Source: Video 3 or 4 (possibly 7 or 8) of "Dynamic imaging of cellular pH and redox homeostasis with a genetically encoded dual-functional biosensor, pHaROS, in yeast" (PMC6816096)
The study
The authors build pHaROS, a fusion of iLOV (fluorescence depends on redox state) and mBeRFP (fluorescence depends on pH), and use it to follow both in living cells.

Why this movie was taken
It belongs to recordings of single budding yeast (Saccharomyces cerevisiae, strain BY4741) under normal conditions, with the probe sent to the nucleus (NLS-pHaROS). Single panel, spinning disc confocal, one frame every 5 min, clock printed from 0 to 300 min. The coloured signal is a pseudo-coloured ratio image of the nuclear probe. It is unsure whether it shows pH (561/488 nm red ratio, scale 5.0 to >7.4) or redox potential Eh (iLOV/normalised mBeRFP, scale -310 to -250, presumably mV). No colour or scale bar is visible. The yellow outlines are drawn on and not explained; they probably mark cell edges.

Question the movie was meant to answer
How do the nuclear ratio and the position of the nuclear signal behave over 5 h in this cell?

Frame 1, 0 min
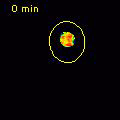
This is a single budding yeast whose nucleus carries NLS-pHaROS, imported through the nuclear pores by the NLS that importins recognise. A companion movie follows the same cell as a pH ratio, so the signal here is almost certainly the redox ratio, Eh: iLOV corrected with mBeRFP. The pores also pass small redox molecules such as glutathione, so nuclear redox state is expected to follow the cytosol closely. In yeast, NADPH-driven glutathione and thioredoxin systems keep both compartments reducing, while the proton pumps Pma1 and V-ATPase hold cytosolic pH near 7 during growth (PMC3506951). The recording asks whether redox balance holds for 5 h without added stress, long enough for growing yeast to divide more than once. Yeast divides with its nuclear envelope intact, so the probe should stay nuclear as the nucleus moves to the bud neck and is shared with the daughter.

At the start, the cell appears unbudded, with one slightly oval outline and no second compartment, which suggests G1, though a small bud could be missed. Its single nucleus is compact and round, about 0.4 of the cell's width, and lies slightly off-centre, perhaps displaced by a vacuole that is not labelled here. The ratio is mostly toward one end of the scale, probably the higher and more oxidised one. Its patchiness and differing rim probably reflect pixel noise and weak edge signal rather than real nuclear gradients.

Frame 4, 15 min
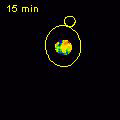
The cell has committed to division and is channelling its growth into a bud. The bud is first outlined at 5 min, about a quarter of the mother's width, and reaches about a third by 15 min, while the mother's size barely changes. In yeast, Cdc28 with G1 cyclins activates polarity through Cdc42, and actin cables carry secretory vesicles with membrane and wall enzymes to the bud. A bud this large at first sight was probably already emerging at 0 min, so my G1 reading should shift to late G1 or the G1/S transition.

The nucleus stays whole in the mother, drifting slightly from the bud side to the cell's middle, so migration to the neck has not begun.

Its ratio falls by 5 min, stays lower at 10 min and partly recovers by 15 min: mildly more reduced, if the scale runs as assumed. Over the same 15 min the companion pH ratio of this cell climbs from mid-scale to its ceiling, above pH 7.4. A more alkaline nucleus could make thiol couples more reducing, so the dip may be linked, though early light exposure or focus could move both ratios. Since small redox molecules diffuse quickly, the changing patches are probably noise or small movement between exposures.

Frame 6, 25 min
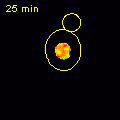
The cell keeps putting its growth into the bud, which widens from about a third to just over half of the mother's width while the mother's size holds steady. If the bud is roughly spherical, that is a four- to fivefold gain in volume in 10 min, though the estimate depends on the drawn outlines. The bud stays round, with no sign of elongation. In yeast this stage usually accompanies DNA replication, so the cell is probably in S phase, but nothing here reports DNA.

The nucleus remains whole near the mother's centre, and the bud shows no probe signal, so growth is running ahead of nuclear delivery. Dynein and Kar9-guided microtubules normally bring the nucleus to the neck later.

The nuclear ratio drops again at 20 min, then returns by 25 min to a high, more even level. The early dip therefore looks like fluctuation, not a lasting redox shift. The low-ratio side switches between frames, which fits nuclear movement between channel exposures better than a real gradient.

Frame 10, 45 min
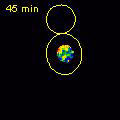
The bud is now nearly as large as its mother, but the nucleus has not yet moved to be divided. Bud width rises from just over half to about four-fifths of the mother's by 40 min, nearly a fourfold gain in volume if both are spheres, then does not visibly change by 45 min. The mother's size holds steady, so new membrane and wall still go to the bud. Its round shape fits growth over the whole bud surface, which in yeast follows the Clb–Cdc28-driven switch away from tip growth.

The nucleus stays round and near the mother's centre. For a bud this size that is rather late: in the study's dividing control cell, the nucleus enters a bud only about half the mother's width. The cell is probably in G2 or early mitosis.

The nuclear ratio declines in steps and is mixed to low by 45 min: more reduced, on the assumed scale. This run is longer than the earlier dips, so fluctuation alone is less convincing. However, the growing pixel scatter suggests a weakening signal, and unequal bleaching could contribute. The low half facing away from the bud at 40 min does not persist, so it is probably not a real gradient.

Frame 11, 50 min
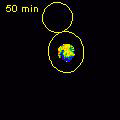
The cell has regained a mid-to-high nuclear ratio without starting nuclear division. Much of the nucleus returns to the higher level, more oxidised on the assumed scale, so the decline to 45 min was not lasting. A bleaching drift alone should not reverse like this, so a brief change in redox balance, or simple measurement variation, fits better.

The remaining low crescent faces away from the bud. I said that the similar pattern at 40 min did not persist; it has now recurred. A true gradient is still unlikely, because small redox molecules and the probe itself should mix across the nucleus in seconds. The pair shifted and tilted slightly, so movement between exposures may explain it. The nucleolus, which often sits opposite the bud-facing spindle pole, is a more speculative source if it holds less probe.

The bud enlarges little, if at all, and has no nuclear signal. The nucleus remains whole at the mother's centre, so anaphase is not visible.

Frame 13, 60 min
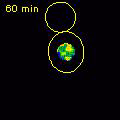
The cell is now holding with a nearly full-grown bud and an undivided nucleus. Bud and mother outlines keep their sizes within a few percent, so the growth plateau that began around 40 min has lasted about 20 min. The bud swings slightly about its junction with the mother, probably passively. The nucleus stays round near the mother's centre, neither stretched nor at the neck, and the bud has no probe signal. This still fits G2 or mitosis before anaphase. A slow cycle, perhaps partly from repeated illumination, or delayed spindle positioning could explain the wait, but no spindle marker can tell these apart.

The nuclear ratio climbs further by 55 min, then falls to mid-scale by 60 min: more reduced, on the assumed scale. With the division state unchanged, this up-and-down course fits fluctuation or measurement variation better than a cell-cycle step.

The low crescent facing away from the bud shrinks and is partly replaced by a high patch, which weakens my nucleolus idea.

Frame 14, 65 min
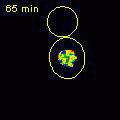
The cell is still waiting before nuclear division, with bud growth paused. Bud and mother keep their sizes, so the plateau now spans about 25 min. The pair drifts as a unit, and the nucleus moves with its mother, staying at her centre rather than approaching the neck. Its outline is more ragged and perhaps slightly broader across the mother–bud axis. Anaphase would instead stretch it along that axis, through the neck, so this is probably weak edge signal.

The nuclear ratio rises partway back from mid-scale, toward more oxidised on the assumed scale, but the pixels scatter more widely. Another reversal within 5 min, with no change in division state, favours measurement variation around a fairly stable balance, though a small real swing is possible.

Low-ratio pixels now dot the rim, including the bud-facing side, and the crescent facing away from the bud is gone. That further weakens the nucleolus idea and fits noise from a dimming probe, though ratio images cannot show brightness directly.

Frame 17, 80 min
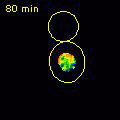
The cell stays held before anaphase while its nuclear ratio makes a deeper, longer excursion than the recent flickers. Most of the nucleus falls to the low end by 70 min and remains there at 75 min, then recovers to mid-to-high by 80 min: a transient shift toward more reduced, on the assumed scale. Two consecutive low readings make simple pixel noise less convincing. A brief change in redox supply is possible, but so is measurement variation: the study's dividing control cell shows dips at least as deep. Loss of focus is less likely, because the nucleus keeps its full width in both ratio movies.

The bud-facing side again reads higher at 80 min, and weakly at 70 min when the outlines had not moved, so movement between exposures no longer explains every case. A fixed channel offset, or less probe in the nucleolus, deserves reconsideration.

Bud and mother keep their sizes, extending the growth plateau to about 40 min. The nucleus remains whole and central in the mother, with no probe in the bud. In the dividing control the bud receives its nucleus about 65 min after the bud appears, so this cell is now late.

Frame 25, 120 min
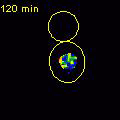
The cell still has not divided its nucleus about two hours after its bud appeared, longer than a whole cycle in well-fed yeast, so a delay or arrest before anaphase is now more likely than slow progress. The nucleus drifts slightly within the mother but never reaches the neck, and the bud shows no probe. The outlines are exactly unchanged since 80 min and may simply have been reused, so I should not treat the growth plateau as measured.

The nucleus grows a small projection facing away from the bud. It appears intermittently here, most clearly at 105 and 115 min, but the companion pH movie shows it in every frame from 105 to 120 min, after a blunt point at 95 min. It is therefore a real extension of the nucleus rather than edge flicker. In mitotically delayed yeast, membrane keeps being made and the envelope can expand beside the nucleolus into a "flare" (PMC10298490), so this is a possible sign of such a delay.

The ratio is mid-to-high at 85–90 min, drops by 100 min, partly rebounds at 115 min and is mixed to low at 120 min. A slow reducing drift is possible on the assumed scale, but the coarser pixel scatter suggests that fading probe contributes. High-ratio patches change sides, arguing against a stable gradient.

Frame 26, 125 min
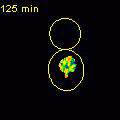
The nucleus now has a clear projection facing away from the bud, about a quarter as long as the nuclear body is wide. It contains probe, so nucleoplasm extends into it. It continues the extension already present at 105–120 min, now at its sharpest in this signal. A flare beside the nucleolus fits a mitotic delay, but microtubules pushing or pulling on the envelope could also shape it. It is not visible division: the main body stays round, and no probe enters the bud.

The nucleus sits closer to the neck relative to the mother's outline, perhaps the start of positioning. However, the outlines have just moved after staying fixed since 80 min, so part of this approach may be older or artificial.

The ratio rebounds to mid-to-high across most of the nucleus, more oxidised on the assumed scale. This weakens the slow-drift idea and again favours fluctuation.

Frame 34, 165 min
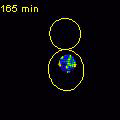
The cell still has not divided its nucleus, and the projection eventually retracts or turns out of view. In this signal it is already hard to see by 130 min, but the companion pH movie still shows it clearly at 130 and 135 min; it is gone from both by 140 min. It thus lasted at least 30 min, long for a single microtubule pull or push, so a local expansion of the envelope fits better. It disappears as the nucleus shifts sideways, so rotation out of the focal plane could have hidden it.

The nucleus wanders sideways until about 145 min, then returns and ends slightly nearer the neck. Cytoplasmic microtubules may steer it, but the approach is too small to call positioning. Its main body keeps its width and the bud has no probe, which argues against an unnoticed division.

The ratio plunges at 130 min, is high again at 140 min, then declines and stays low from 150 to 165 min: more reduced, on the assumed scale. Four consecutive low readings make this the longest low run so far, so a sustained shift deserves consideration, though fading probe remains possible.

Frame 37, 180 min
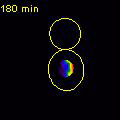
The nucleus retreats from the neck rather than advancing into mitosis: after hovering near the bud side until 170 min, it slips back by 175 min and lies near the mother's centre at 180 min. It stays whole and the bud has no probe, so the earlier approach was wandering, not positioning. Because the outlines do not change, some of this could be drift of the whole cell.

The ratio rises only slightly at 170 min and is low-to-mixed again at 175 min. The nucleus has therefore stayed in the lower part of the range since 150 min, more reduced on the assumed scale, a longer low phase than any before. At 180 min the ratio rises smoothly from very low to very high across the nucleus, perpendicular to the mother–bud axis. Diffusion should erase such a redox gradient quickly. The nucleus also looks about a quarter narrower along that direction here and in the companion pH movie, as expected if the cell moved sideways between channel exposures and only the overlap was kept. No average is trustworthy in this frame.

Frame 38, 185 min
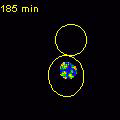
The nucleus is still whole and undivided, and it lies closer to the neck relative to the mother's redrawn outline. It moved much less than the outlines did, so this is probably not active positioning. The outlines had stayed fixed while the cell may have been moving, so the retreat I described as wandering at 180 min was probably largely whole-cell drift. The bud also swings sideways about its junction, which fits a physical shift of the pair better than microtubule pulling. It still contains no visible probe.

The steep side-to-side gradient vanishes within 5 min, leaving a round nucleus of its former width with scattered low and intermediate ratios. That supports displacement between channel exposures at 180 min, perhaps while the cell was moving, rather than a real redox gradient. The low-to-mixed ratio resembles that at 175 min, so the low phase since 150 min simply continues.

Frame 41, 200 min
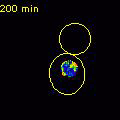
The cell is still held with one undivided nucleus, now 200 min into the recording, and the nucleus is not being positioned for division. It shifts slightly in the bud's direction while the outlines stay fixed through 195 min. At 200 min the redrawn outlines have moved by about the same amount, leaving its distance from the neck unchanged. This supports the whole cell drifting, with the nucleus carried along, rather than dynein pulling it. The bud swings further around its junction, probably passively, and still shows no probe. A daughter nucleus outside the focal plane cannot be excluded, though the mother's nucleus shows no loss of width.

The nuclear ratio rises to mixed-to-high at 190 min, then falls to mostly low at 195 and 200 min: more reduced, on the assumed scale. Apart from that one rise, and the unusable 180 min frame, it has been low since 150 min. A slow reducing shift is now likelier than frame-to-frame variation alone, although iLOV signal fading faster than mBeRFP would look the same. A high patch on the side toward which the bud swung may reflect movement between exposures, but a smaller one opposite fits noise better.

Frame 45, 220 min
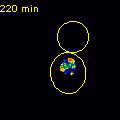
The cell remains held with one undivided nucleus at 220 min, and nuclear position shows no lasting change. The nucleus edges toward the bud until 215 min while the mother's outline stays fixed. The outline then shifts the same way at 220 min, restoring nearly the earlier gap to the neck. Whole-cell drift explains most of this, though a slight approach within the mother remains possible. By 205 min the bud has swung back around its junction, reversing its previous swing, which fits passive pivoting. It still shows no probe.

The nuclear ratio is still low at 205 min, jumps mostly high at 210 min, settles to a fairly even low-to-mid level at 215 min and becomes patchy, mid-to-low by 220 min. The rise toward more oxidised, on the assumed scale, interrupts the long low phase but largely fades within 5 min, so it may be measurement variation. The high patches now at the bud-facing and lateral rim probably reflect weak edge signal, since small diffusing molecules would not sustain such islands.

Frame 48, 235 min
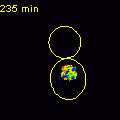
The cell still holds one undivided nucleus, and its nuclear ratio climbs out of its long low phase without any step toward division. Most of the nucleus jumps to mid-to-high by 225 min, eases to mid-scale by 230 min and is mixed mid-to-high at 235 min: more oxidised, on the assumed scale. Three consecutive readings well above those typical of 150–205 min make this more than one noisy frame. Irreversible bleaching alone should not reverse, so the low phase is better explained by a slow reversible redox shift or by focus and illumination. High patches tend to stay on one lateral rim, and low patches on the other, across these readings. A small channel offset is likelier than a gradient that diffusion would erase.

The nucleus moves away from the bud by 230 min, and the redrawn outlines follow by 235 min, leaving its distance from the neck nearly unchanged. This again favours whole-cell drift. The bud pivots to the opposite side of the mother's axis, probably passively, and still shows no probe.

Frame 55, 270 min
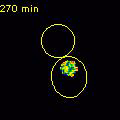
The cell still has one undivided nucleus, which now lies slightly closer to the neck. It moves toward the bud, most clearly after 250 min, and the mother's redrawn outline follows only about halfway, so the gap to the neck shrinks by about a third. Whole-cell drift explains part of this; the rest could be a small pull by cytoplasmic microtubules, but the nucleus stays round and no probe enters the bud.

The bud is now more than nine-tenths of the mother's width, against about four-fifths at 40 min, while she is nearly unchanged. If the outlines are accurate, bud growth slowed rather than stopped, so I overstated the plateau. It also pivots further to the same side.

The nuclear ratio collapses almost uniformly at 240 min, rebounds to mid-scale by 245 min, is low inside a higher rim at 250 min and recovers to mid-scale by 270 min. Such a uniform drop is not pixel noise: a brief reducing shift, on the assumed scale, or a one-frame change in channel intensity could cause it. The nucleus keeps its size in that frame, here and in the companion pH movie, so loss of focus is less likely. The rim is probably weak edge signal.

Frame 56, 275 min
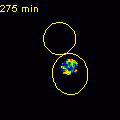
The cell still holds one round, undivided nucleus, and the nucleus's apparent approach to the neck partly reverses. The mother's redrawn outline moves toward the bud by more than the nucleus does, widening the gap to the neck again, though not quite to its earlier size. At 270 min I gave microtubule pulling too much room; delayed redrawing of a drifting cell explains much of that approach. The bud shows no probe, so there is no sign of a nucleus entering it.

The bud's outline is a few percent narrower than before. A walled bud is unlikely to shrink this way without stress, so this gives a sense of tracing error and makes the late slow growth less certain.

The nuclear ratio slips from mid-scale to mixed-to-low, more reduced on the assumed scale. Low pixels spread through the interior while high patches remain at opposite edges, which fits noise and weak edge signal better than compartments within the nucleus. The fall is within earlier swings, so it shows no lasting shift.

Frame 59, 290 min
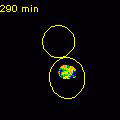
The cell still holds one undivided nucleus, and its nuclear ratio swings both ways around a roughly similar level. Most of the nucleus rises to mid-to-high by 280 min, turns mixed at 285 min with a low patch facing the bud, and is mid-to-high again at 290 min: more oxidised on the assumed scale. The patch is gone within 5 min, so neither a lasting redox shift nor a stable gradient is shown.

The nucleus moves away from the bud until 285 min while the outlines barely move, and the outlines follow by 290 min, leaving a slightly wider gap to the neck. Whole-cell drift again explains most of this.

From 280 min the nucleus is slightly broader across the mother–bud axis than along it, the opposite of anaphase stretching. The companion pH movie shows the same smooth oval, so weak edge signal is an unlikely cause. A large vacuole pressing from the far side is possible, but none is labelled. Mother and bud keep their sizes, and the bud shows no probe.

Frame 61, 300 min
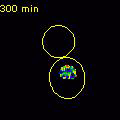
The cell ends the 5 h as it has been since its bud filled out, with one undivided nucleus in the mother and no visible probe in the bud. No second bud is outlined either, whereas a mother that had divided unnoticed would normally rebud within this time. That supports a cell-cycle block before nuclear division, perhaps from repeated illumination, though a daughter nucleus out of focus cannot be fully ruled out.

The nuclear ratio is mixed at 295 min, with a low centre and higher edges, then falls to mid-to-low by 300 min: more reduced, on the assumed scale. Although the recording began higher, similar lows have repeatedly reversed, so this endpoint does not establish a net change. The low centre does not persist as a compartment.

The nucleus barely moves and is flattened on the side away from the bud. The companion pH movie shows the same smooth flattening at 300 min, so it is probably real shape rather than ragged edge signal; an unlabelled vacuole pressing on that side is the likeliest cause.

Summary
A budding yeast keeps its nucleus reducing through NADPH-driven thiol systems, and small redox molecules cross the nuclear pores, so nuclear NLS-pHaROS should largely follow the cytosol. This movie is almost certainly the redox (Eh) half of a pair; the study presents the cell as one that cannot enter M phase. The cell puts its growth into a bud, outlined by 5 min and about four-fifths of the mother's width by 40 min. Growth then slows or stops, and later outline changes are near tracing error.

One nucleus stays in the mother through 300 min, with no probe in the bud and no second bud outlined. In the study's dividing control, the nucleus enters the bud about 65 min after budding. The ratio starts high and swings from frame to frame, with marked lows at 70–75, 130 and 240 min. Beneath these swings it declines, stays low from about 150 to 205 min apart from 190 min, then partly recovers after 225 min. A nuclear projection lasts from about 105 to 135 min.

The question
The nuclear ratio is not steady. If higher means more oxidised, the nucleus becomes more reduced over the first 2.5 h and partly returns. Bleaching alone should not reverse. The dividing control swings as much between frames, so single dips need not be biological. The companion pH ratio reaches its ceiling, above pH 7.4, by 15 min and essentially stays there; growing yeast usually holds its cytosol near pH 7 (PMC3506951). With pH off the top of its scale, the correction used for Eh may also be unreliable, which is my guess.

The nucleus lies near the mother's centre until about 120 min, about a third of her length from the neck, and mostly on her bud side afterwards, at half that distance or less. Much of the frame-to-frame movement is whole-cell drift, but the net shift is real unless the outlines mislead. It never visibly enters the bud. A daughter nucleus out of focus is possible, but bud nuclei are visible in the control under the same display.

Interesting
1. The nucleus stays undivided for almost 5 h after budding. I am confident of one visible nucleus and fairly confident of a block, but its cause is not shown. In other work, nocodazole-blocked nuclei stay in the mother, whereas nuclei blocked by APC loss tend to traverse the neck (PMC10298490), so a block before metaphase or a microtubule fault fits better. Light damage is also possible. Test with z-stacks, spindle and Myo1 markers, lower light doses, and Mad2 or Rad53 mutants.

2. The nucleus enlarges as the bud fills. From 0 to 60 min its volume, if spherical, rises about 1.5-fold here and about 2.5-fold by the companion movie's silhouette; mother plus bud volume rises about 1.5-fold. Yeast holds this proportion nearly constant. Confidence is low to moderate, since thresholding and focus alter apparent size. Test with a nuclear-envelope marker and 3D volumes.

3. The nucleus extends a projection away from the bud for at least 30 min, seen in both ratio movies. Envelope expansion beside the nucleolus, as in mitotic delay, is the leading idea. However, the study's unbudded cell blocked before S phase shows a similar spike, so it may mark arrest or continued membrane growth rather than mitosis. Confidence that it is real is high; in its cause, low. Test with envelope, nucleolar and tubulin markers, with and without nocodazole.

